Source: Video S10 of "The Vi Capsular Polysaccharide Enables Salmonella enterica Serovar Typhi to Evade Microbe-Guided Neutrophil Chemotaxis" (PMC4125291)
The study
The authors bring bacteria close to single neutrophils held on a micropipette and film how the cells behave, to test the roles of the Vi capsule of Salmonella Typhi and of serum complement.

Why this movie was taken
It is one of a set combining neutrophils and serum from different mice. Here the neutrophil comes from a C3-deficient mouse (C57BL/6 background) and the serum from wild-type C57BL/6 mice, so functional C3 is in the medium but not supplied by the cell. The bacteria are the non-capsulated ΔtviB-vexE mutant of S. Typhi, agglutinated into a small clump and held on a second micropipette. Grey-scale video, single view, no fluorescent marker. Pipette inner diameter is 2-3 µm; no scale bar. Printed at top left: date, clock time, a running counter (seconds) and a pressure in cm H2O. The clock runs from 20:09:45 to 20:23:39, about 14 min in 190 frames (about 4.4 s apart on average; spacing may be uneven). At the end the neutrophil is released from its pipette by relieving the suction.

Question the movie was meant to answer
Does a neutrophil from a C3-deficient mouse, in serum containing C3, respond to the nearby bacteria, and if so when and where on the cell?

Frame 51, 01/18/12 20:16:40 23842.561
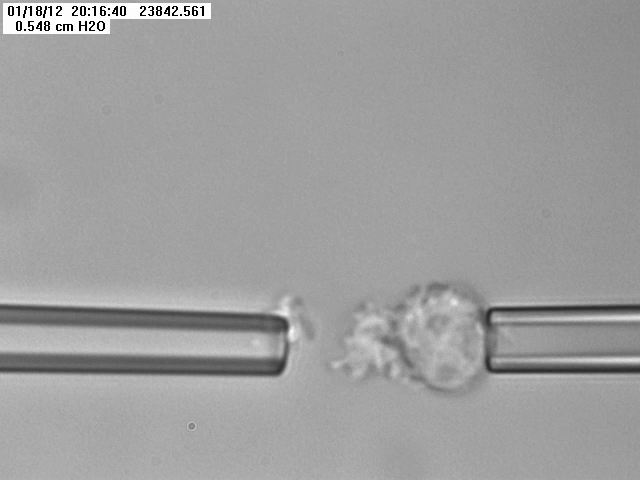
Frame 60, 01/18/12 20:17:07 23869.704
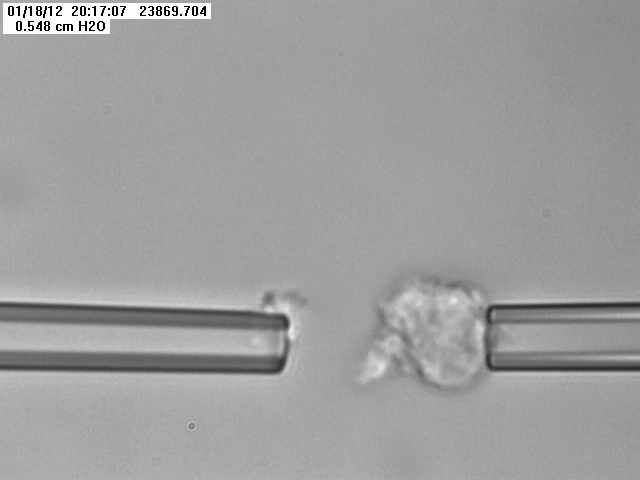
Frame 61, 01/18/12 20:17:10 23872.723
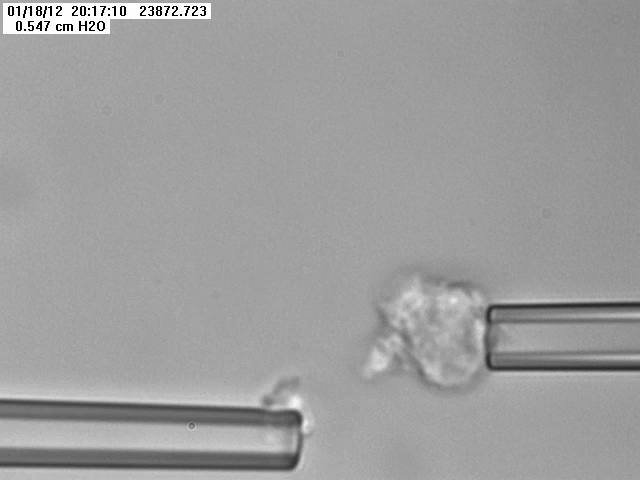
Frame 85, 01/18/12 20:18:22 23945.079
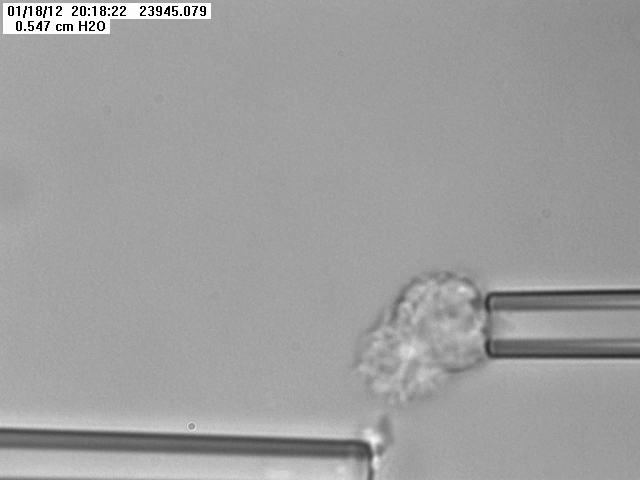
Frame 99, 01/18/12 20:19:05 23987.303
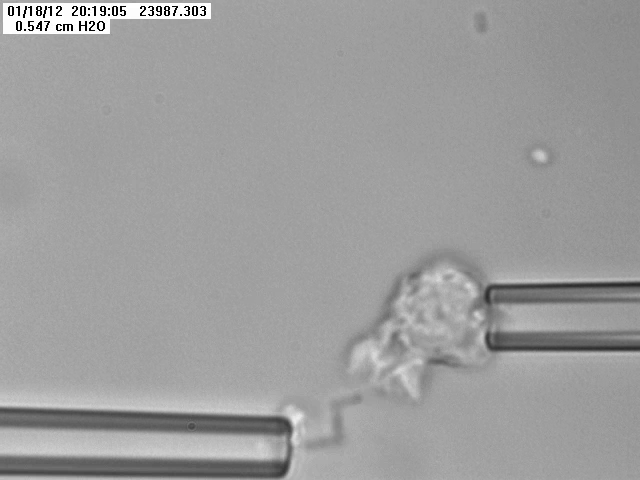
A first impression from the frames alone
Neutrophil resets to a nearly round state before building a new front toward the moved bacteria. Frames: after the clump is carried below (frames 61-62), the old pseudopod and the upper shoulder both disappear, the cell is nearly round around frames 71-76, and a large ruffled pseudopod then grows on the lower flank by frames 82-85. Established: neutrophils can turn by steering an existing front or by forming a new one. Inference: with a large-angle shift of the source, this cell takes the collapse-and-rebuild route, so the old front may have to release shared actin regulators or membrane first. A cell that cannot make C3 does this in C3-containing serum, so serum C3 could supply enough gradient for steering.

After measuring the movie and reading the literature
Neutrophil swaps fronts when bacteria are moved
When the bacterial clump is moved below this one held neutrophil, its already shrinking arm retracts, a brief flap grows on the wrong side, and a new arm forms on the bacteria's side about 30 seconds later, much as already published for this kind of assay.

What cannot be decided comes first: this is one cell with two non-contact relocations, no molecular marker and no sham move, so the cause of the front change is untested.

A neutrophil held on a pipette faces a small bacterial clump. Between frames 60 and 62 the clump is carried from the cell's left to below it, about 68 degrees at nearly constant distance. The first reader saw the cell reset to a nearly round state and then build a new front.

The core is seen. In a drift-corrected edge kymograph the old pseudopod is gone by about frame 67, cell area dips at frames 70-72, and a ruffled front rises on the lower flank from frames 70-71, about 30 s after the move. Images agree.

Several measurements go against the reading. The old pseudopod was already shrinking: its reach fell from 106 px at frame 51 to 89 px at frame 60, before the move. The upper shoulder first grew, away from the bacteria, from 57 to 77 px. At frames 71-72 that fading flap and the new lower front coexist, so the roundish outline is a crossing point of two fronts rather than a blank state. Earlier, the front wandered about 85 degrees while the clump stayed put. And by frames 120-123 the cell is compact again although the clump has not moved, so rounding does not need relocation.

The idea that a large angle forces collapse first is not supported. At the larger second move, about 150 degrees, the upper edge rose before the old front was gone. Among five other movies, retraction and a new front are clear in two, a nearly round stage in one (wild-type S12), overlapping fronts in S2, and an apparent gradual swing in S8. The C3-free control makes no pseudopod before contact.

The best explanation, about 75%, is ordinary front replacement with some spontaneous turnover. Fronts ended on the clump's side in 2 of 2 relocations, though 20-50 degrees off aim. PMC5445147, opened, already reports that wide-arc moves cause retraction and a new pseudopod, and slow moves a following one, explained by dispersal of C5a. The source paper notes quick responses to relocation. Only the brief wrong-side flap, seen once, is left as possibly new.

A caution: by eye, Fig. 3C (wild-type cell) matches this movie and Fig. 3B (C3-deficient cell) matches the file called S11. Dates fit a swap, but no pixel match was possible. No argument should rest on this cell lacking C3.

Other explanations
1) Spontaneous front turnover alone, about 17%. For: at frames 27-57 the front wanders from about +60 to -25 deg while the clump stays near +6; the old front shrinks before the move; the flap at 63-70 points away; the cell rounds again at 120-123 with no move. Against: 2 of 2 relocations are followed by a front on the clump's side within about 10-30 s. Two events cannot exclude chance.
2) Old front must collapse first to free shared regulators or membrane, about 4%. For: loss and gain are roughly sequential at frames 66-72. Against: decline precedes the move, fronts overlap, a third flap grows meanwhile. At the larger second move (about -61 to +87 deg, frames 98-102) the upper edge rises before the old front is gone (frame 105: +45 deg 70 px, 0 deg 81 px), so a round stage occurs in at most 1 of 2 relocations. Nothing molecular is imaged.
3) Whole-cell rotation, about 2%: the old pseudopod shortens in place and the lower front grows from smooth edge; granules were not tracked, so not formally excluded.
4) Flow or suction change, about 2%: pressure is constant and retraction precedes the move; flow was not measured.

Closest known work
Nearest, opened: PMC5445147, same kind of single-neutrophil assay with complement. SAME: wide-arc relocation of a target gives retraction within seconds and a new pseudopod; slow relocation gives a following pseudopod; explained by dispersal of the C5a cloud. DIFFERS: human neutrophils; the passages read do not mention a wrong-side flap; its Video S1 could not be viewed. Left as new: only that flap and the pre-move decline, one event each.
PMC8595366 (opened in part): HL60 cells in channels with an optogenetic receptor; reversal is a multi-step tug-of-war in which the stimulated rear gains front activity before the old front loses it. Similar overlap; different geometry and stimulus.
Abstracts only: PMC10553818 (Rac feedback and pilot pseudopods, HL-60), PMC3551912 and PMC4466529 (single-neutrophil assays with zymosan and Coccidioides). Gerisch & Keller 1981 seen only as a reference in PMC8595366.

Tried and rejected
First segmentation merged the cell with the left pipette; redone with masks and drift correction. Solidity as a roundness index: rejected, it peaks while the new front grows. A quiet reset interval: rejected, fronts overlap. A reset specific to relocation: not supported, the cell is just as compact at frames 120-123 without a move. Collapse as the obligatory large-angle route: not supported by the second relocation in this cell. A special property of C3-deficient cells: not supported, since S12 (wild-type) and S2 (human) show a similar sequence and this movie's genotype label is doubtful. Pixel match of Fig. 3 to the movies: attempted, no output. Other movies were not measured with the kymograph.

